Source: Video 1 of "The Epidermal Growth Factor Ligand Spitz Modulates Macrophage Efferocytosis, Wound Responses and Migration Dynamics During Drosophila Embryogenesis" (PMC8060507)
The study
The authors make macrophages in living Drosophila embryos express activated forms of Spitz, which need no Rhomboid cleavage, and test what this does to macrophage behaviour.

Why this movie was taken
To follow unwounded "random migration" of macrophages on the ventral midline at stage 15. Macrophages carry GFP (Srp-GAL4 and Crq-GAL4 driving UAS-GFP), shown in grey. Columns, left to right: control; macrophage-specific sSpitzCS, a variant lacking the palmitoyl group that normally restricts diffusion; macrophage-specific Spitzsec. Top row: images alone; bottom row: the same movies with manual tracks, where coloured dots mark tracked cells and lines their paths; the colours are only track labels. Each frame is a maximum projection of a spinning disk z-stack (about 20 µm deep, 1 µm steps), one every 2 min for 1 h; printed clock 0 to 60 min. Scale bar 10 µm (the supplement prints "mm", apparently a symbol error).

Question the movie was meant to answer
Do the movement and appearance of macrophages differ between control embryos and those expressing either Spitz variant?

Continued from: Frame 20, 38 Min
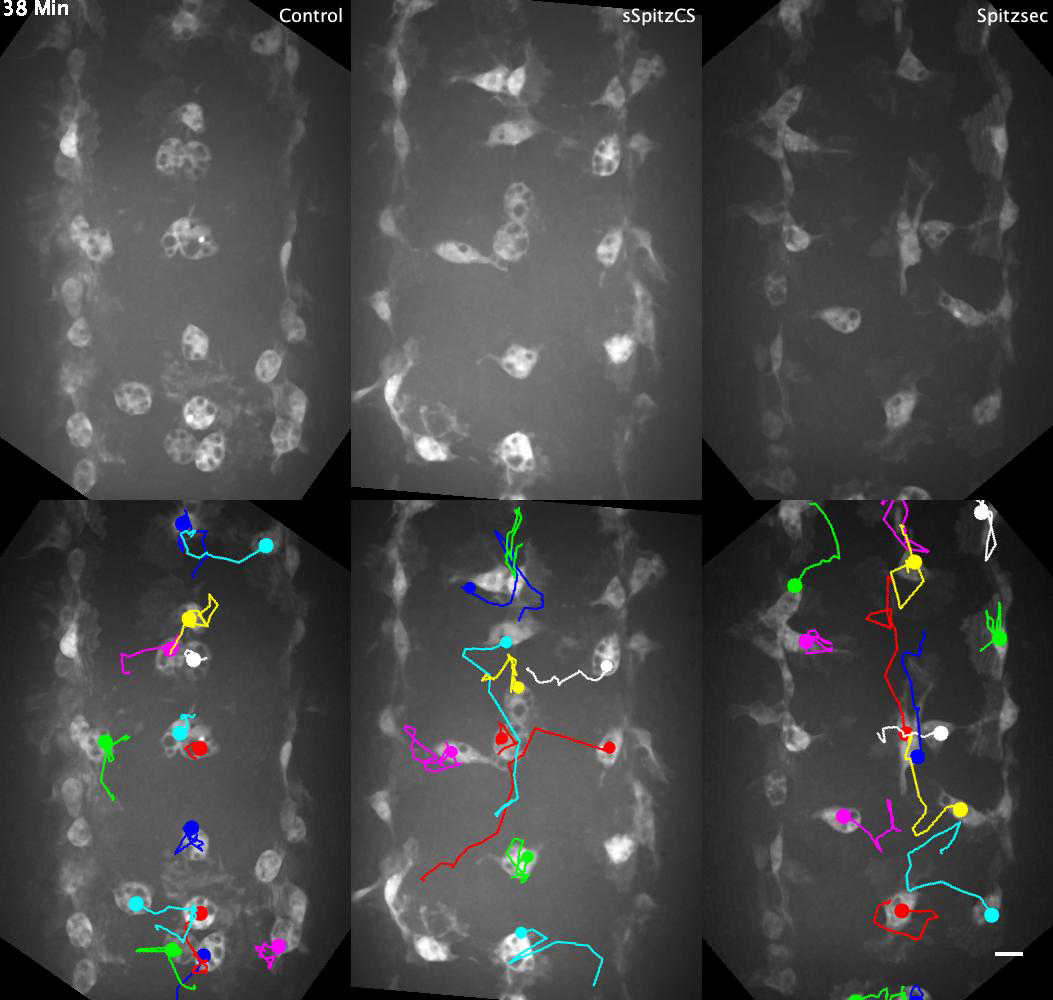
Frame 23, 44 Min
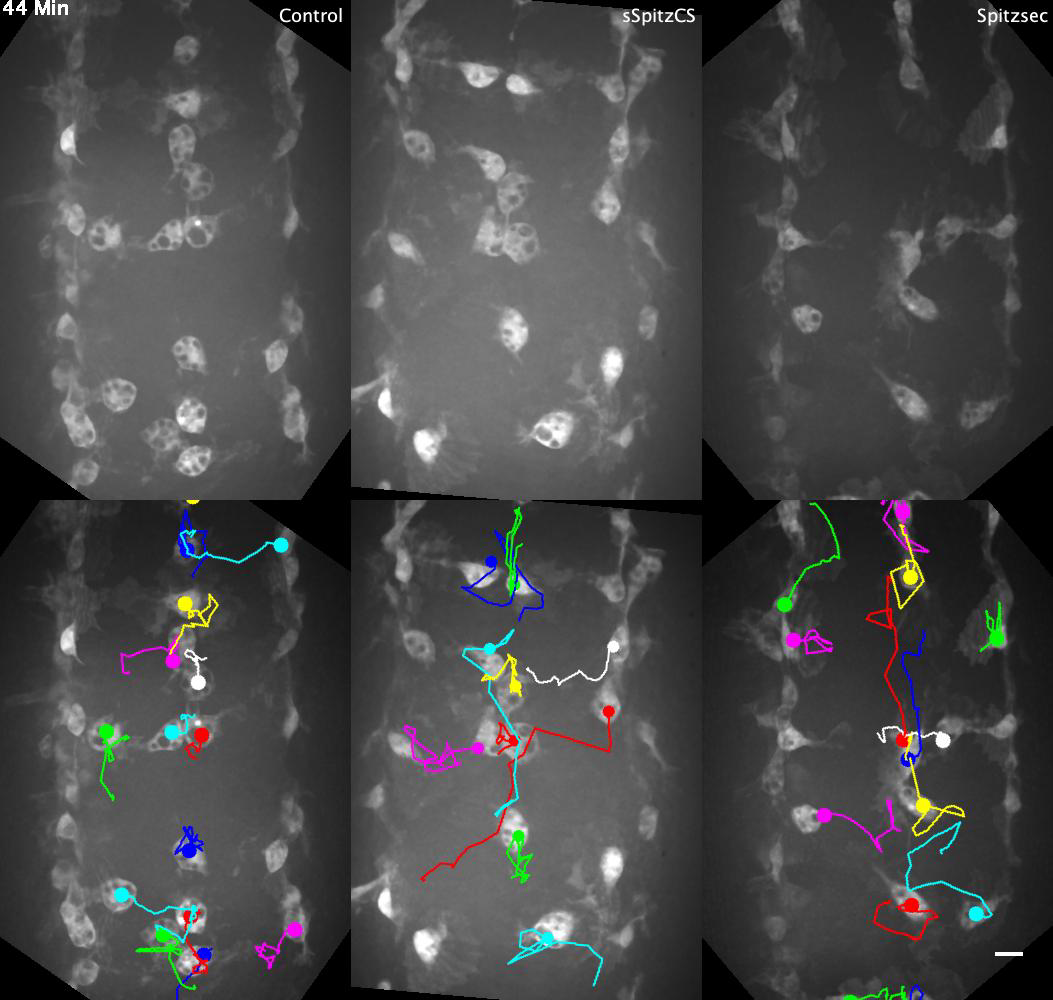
Macrophages in all three embryos are breaking some contacts while forming new ones, so repulsion does not keep them permanently apart. With sSpitzCS, a touching midline pair first draws together as one cell pulls back its outward process, then separates by 44 min. Processes now point in opposite directions toward the lateral lines, fitting contact repulsion with repolarisation. Nearby, a laterally placed cell moves about 10 µm inward and joins a lengthening midline cluster. A brighter cell beside one lateral line spreads a ribbed, fan-shaped lamella, probably supported by cytoskeletal bundles.

In the control, the persistent pair finally shifts from overlapping to side by side, still touching, while another side-by-side pair realigns along the midline.

In Spitzsec, the cell stretched toward the lateral line reverses about 14 µm to meet the midline group, more than half of it in the last two minutes. A group neighbour loses its thin link to that lateral line at 40 min and regains it by 44, and another cell rounds up, revealing clear vacuoles. Rapid bursts again occur between pauses, without establishing faster average migration.

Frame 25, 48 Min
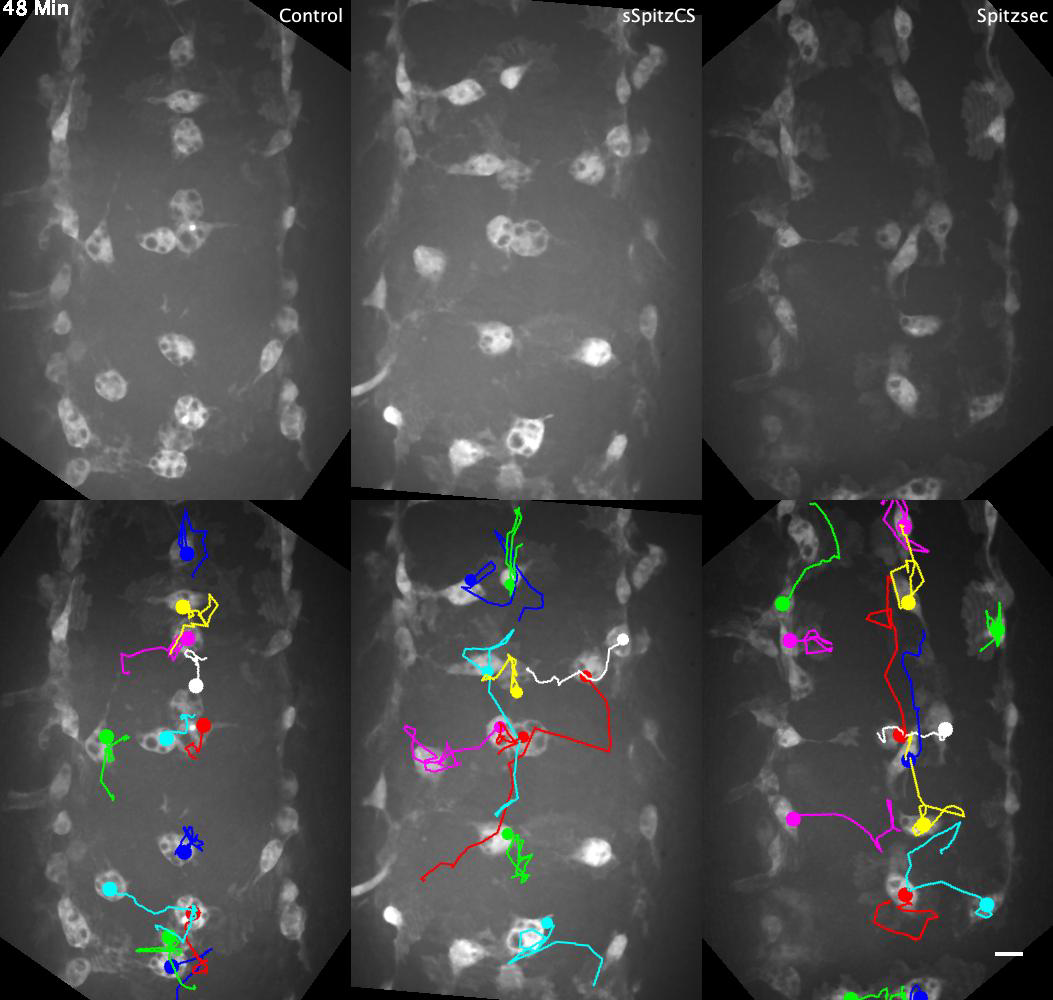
Macrophages are turning protrusions into travel and then rebuilding their polarity, most clearly with sSpitzCS. The bright cell that spread the ribbed lamella advances about 14 µm in the direction its fan pointed, supporting lamella-led crawling. A large, vacuolated neighbour moves roughly 10 µm toward it, mostly in the last two minutes, so by 48 min their edges meet. Another cell leaves the lateral line and rounds up, revealing vacuoles. A midline cell goes from spindle to round to stretched sideways in four minutes, probably by collapsing one front and building another.

In the control, a touching midline pair parts, and one member crawls about 9 µm to join the persistent side-by-side pair. One cell in the end cluster slides a similar distance.

In Spitzsec, a round cell elongates and joins the lateral line, while the group's link to the opposite line retracts. Another cell leaves the group and turns sideways, and a lateral cell sends a long, thin process inward. Travel distances still overlap across conditions.

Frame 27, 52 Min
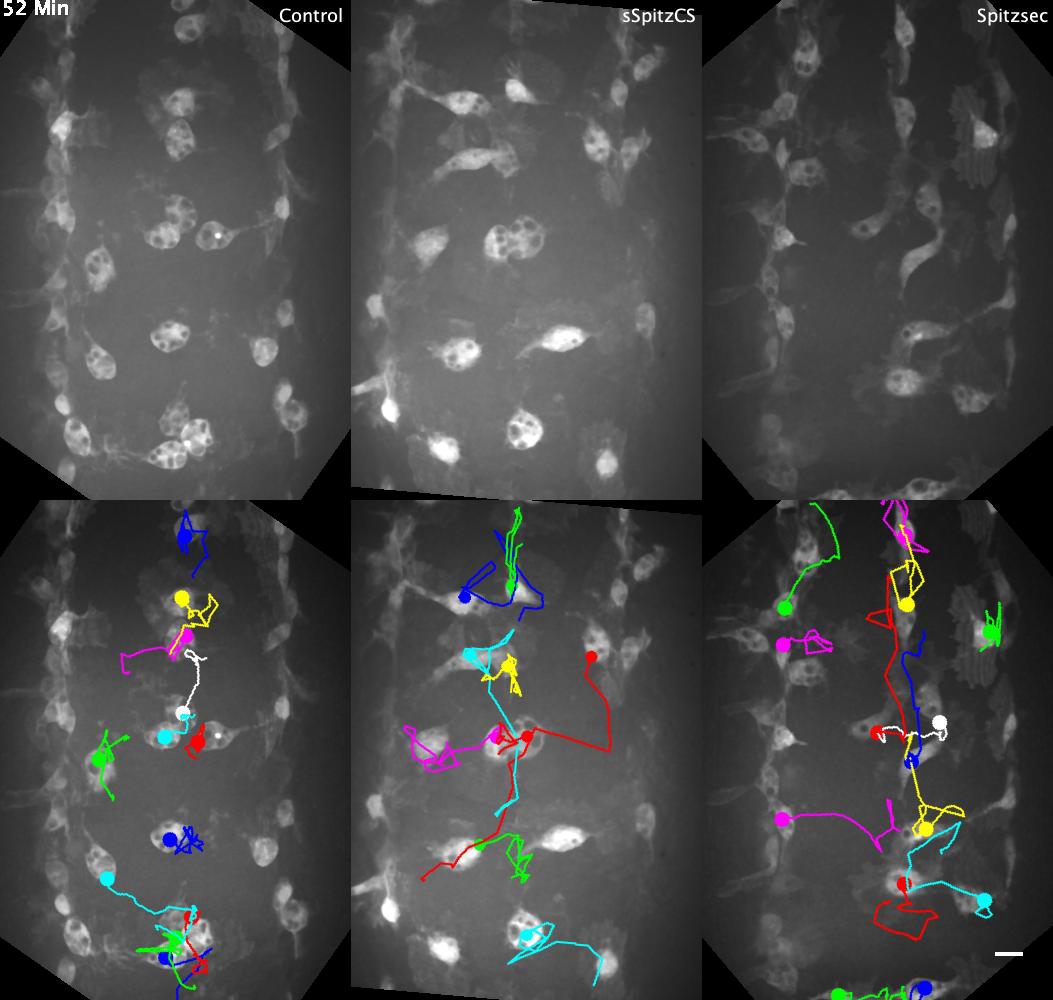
Macrophages are letting go of even long-lived contacts and repolarising toward open space. In the control, the persistent midline pair finally separates, within two minutes and soon after the third cell joined. The departing member crawls about 8–10 µm sideways with a thin process reaching the lateral line, so that pairing was prolonged contact rather than permanent adhesion. A vacuolated cell elsewhere elongates and moves about 9 µm.

With sSpitzCS, the fan-bearing cell that had just met its vacuolated neighbour lets go by 50 min and backs off about 7 µm, while the neighbour hardly moves, a good fit to contact repulsion. A second bright cell, nearer the opposite lateral line, extends a thin inward process, then stretches into a spindle and moves about 13 µm that way, probably led by that protrusion. The vacuolated cell ahead of it moves off steadily, keeping the gap open. A thin strand between a midline and a lateral cell forms and disappears within four minutes.

In Spitzsec, the long inward process from the lateral line withdraws by 50 min. A round midline cell then leaves its group toward that side, while another midline cell gains a link to the opposite line. Displacements remain similar across conditions.

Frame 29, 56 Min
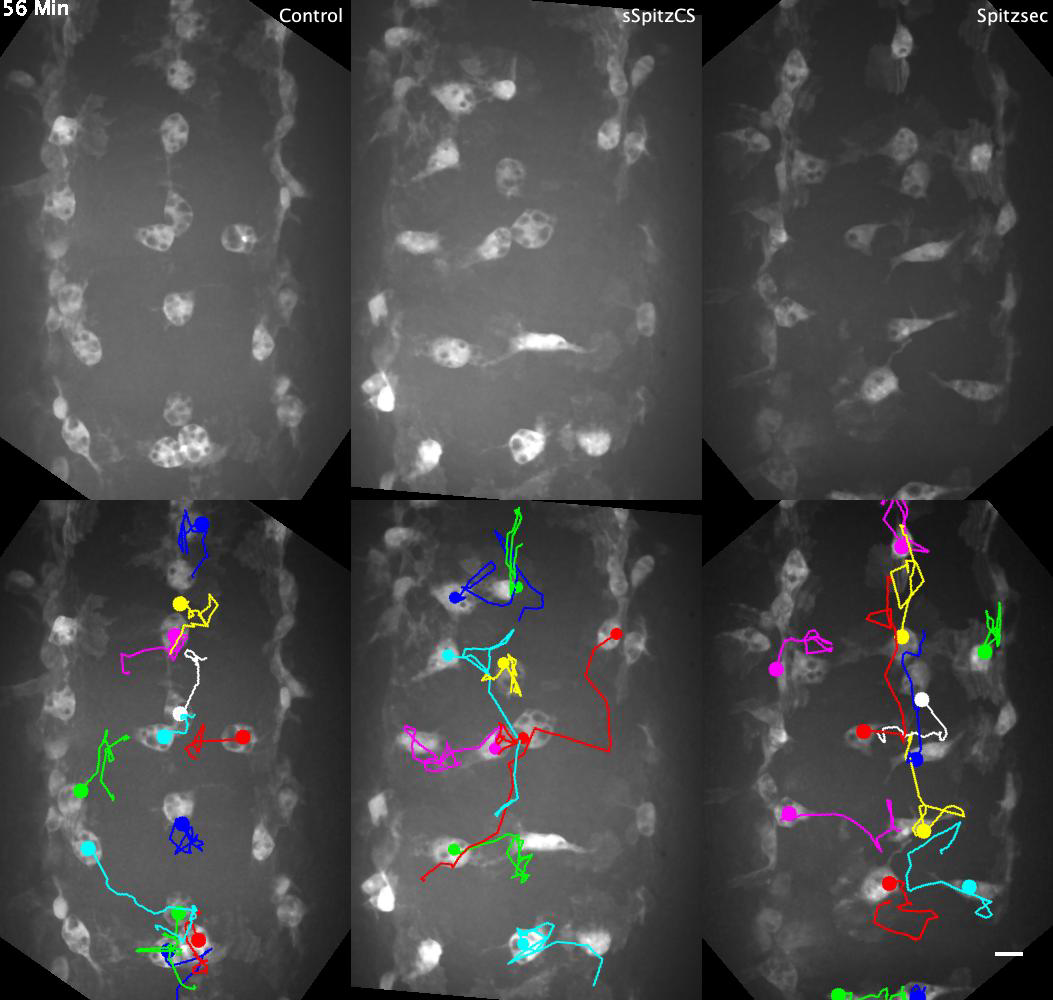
Macrophages are completing separations, then either rounding up or stretching along a new axis, in all three embryos. In the control, the cell that left the long-lived pair loses its process to the lateral line within two minutes yet moves about 9 µm outward, rounding around its vacuoles. A touching midline pair stays together until 54 min, then parts as one member moves roughly 8 µm in two minutes; its partner now has a thin process pointing the other way, fitting contact repulsion. Another vacuolated cell travels about 15 µm to the lateral line.

With sSpitzCS, an overlapping pair splits into a tailed cell and a round, vacuolated one. The bright spindle cell lengthens and holds processes at both ends, yet its body still advances roughly 8 µm, and its inward process appears to reach the vacuolated cell ahead. A rear process therefore does not stop it, probably because the inward front still dominates.

In Spitzsec, a midline cell's link to the lateral line retracts. Two others converge and touch, while two more cells stretch sideways, one of which had been curved. Movement still overlaps across conditions.

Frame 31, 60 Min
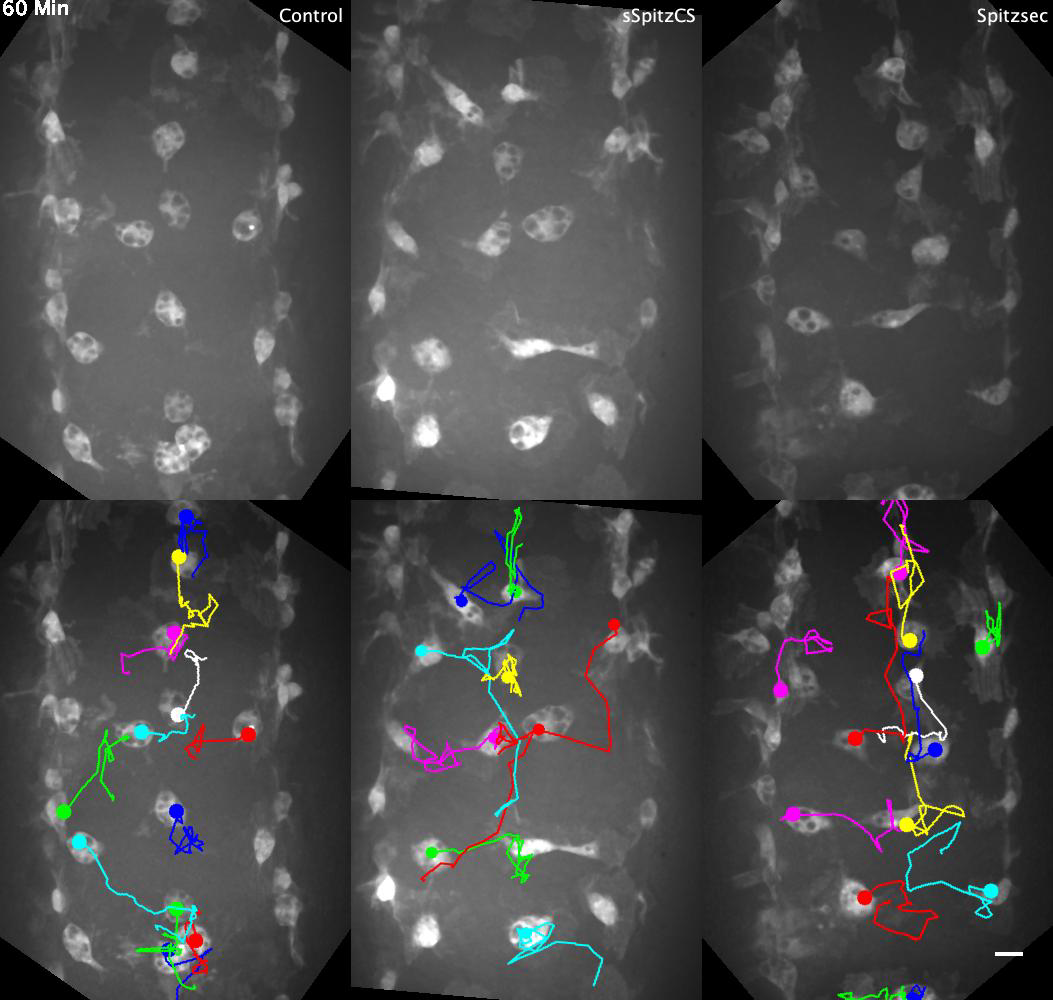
Macrophages end the hour as they spent it, parting, repolarising and settling, with no sign that activated Spitz has switched off wandering. In the control, two touching midline cells hold contact until 58 min, then part as one moves about 8 µm sideways; another joins the lateral line, and the end cluster stays overlapped. The control cell that had just left its midline partner goes about 5 µm farther and then stops; the 16 µm jump in its track is the marker catching up with that two-step move.

With sSpitzCS, a touching vacuolated pair separates in the last two minutes. A plump cell becomes a spindle reaching toward the lateral line, while the bright cell stays stretched between two broadened ends and now gains only a few micrometres. In Spitzsec, a stretched cell rounds up, a midline pair parts and another cell shortens as it nears the lateral line.

Across the hour, contact responses look alike. The drawn tracks average about 2.0 µm/min for sSpitzCS, 1.4 for control and 1.5 for Spitzsec, yet displacement over ten minutes is about 10–11 µm in all three. Spitzsec cells often look leaner, but one embryo per condition cannot establish either difference.

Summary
Embryonic macrophages patrol the narrow space between the ventral epidermis and nerve cord by extending protrusions, moving, touching neighbours and repolarising. At 0 min they occupy a midline row and two lateral lines in all three embryos, so dispersal has already succeeded. Over the hour they alternate between pauses and bursts, including moves of about 20 µm within six minutes at 20–26 min in control and sSpitzCS.

Many contacts end with a process pointing away from the partner, fitting contact repulsion; sSpitzCS cells show this clearly at 26–38 min, and one backs off about 7 µm after a contact at 48 min. Others last longer: a control pair touches by 14 min, overlaps by 30 min and parts only at 50–52 min. In Spitzsec, a stretched midline chain with brief side bridges (about 14 min) breaks up by 26 min, and a many-armed group forms by 30 min. Vacuoles do not prevent crawling; in such GFP-labelled macrophages they correspond to engulfed apoptotic cells (PMC6516643). At 60 min cells are still reshaping, and the midline and lateral lines remain occupied.

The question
Partly. Activated Spitz does not abolish wandering, contact separation or the basic layout (0, 20, 34, 48 and 60 min). Drawn tracks average about 2.0 µm/min in sSpitzCS (12 tracks), 1.4 in control (19) and 1.5 in Spitzsec (13). Yet mean displacement over ten minutes is alike, about 11, 10 and 11 µm, so any extra speed mostly goes into back-and-forth movement. A few variant cells range farther: one sSpitzCS track ends roughly 110 µm from its start, a run the cell body confirms, another about 60 µm, and the farthest Spitzsec track about 57 µm, against about 43 µm in control. Other variant cells barely move.

Spitzsec cells often look leaner, with fewer obvious vacuoles and long thin links (0–34 min), but several are round at 60 min. The companion movie shows a similarly lean, linked Spitzsec network before wounding. sSpitzCS is closer to control in shape. One embryo each here, incomplete tracks and markers that sometimes lag their cells leave speed and shape differences as hints. Fewer corpses alone need not mean faster cells, since stage 15 macrophages without any apoptosis move at normal speed (PMC6516643).

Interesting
1. One Spitzsec cell beside a lateral line keeps rebuilding a ribbed lamella, yet ends near its start. It slides up to about 18 µm along the line by 30 min and then returns, so it can crawl but does not hold a direction. Neighbours along the line may confine it. I am fairly sure of the behaviour, but not of a link to Spitz. Imaging actin, microtubules and adhesions across many embryos would test it.

2. Contact lifetime varies greatly: some links break within two minutes, while the control pair touches for about 35 min. In dispersing macrophages, repulsion takes only a few minutes and was not seen after collision with a static cell's lamella (PMC4398973). This pair hardly moved, which may explain its delay; a shared corpse is another possibility. The variation is clear, the cause speculative. Two-colour labelling with actin and microtubule reporters would separate true contact from projected overlap; corpse markers would test sharing.

3. A control cell with a large vacuole carries a bright spot that appears to stay with it from 0 to 60 min, even as it leaves the midline. It may be undigested corpse material or a GFP aggregate, so the identity is uncertain. Lysosomal and apoptotic-cargo markers, plus a GFP-free autofluorescence control, would distinguish these.

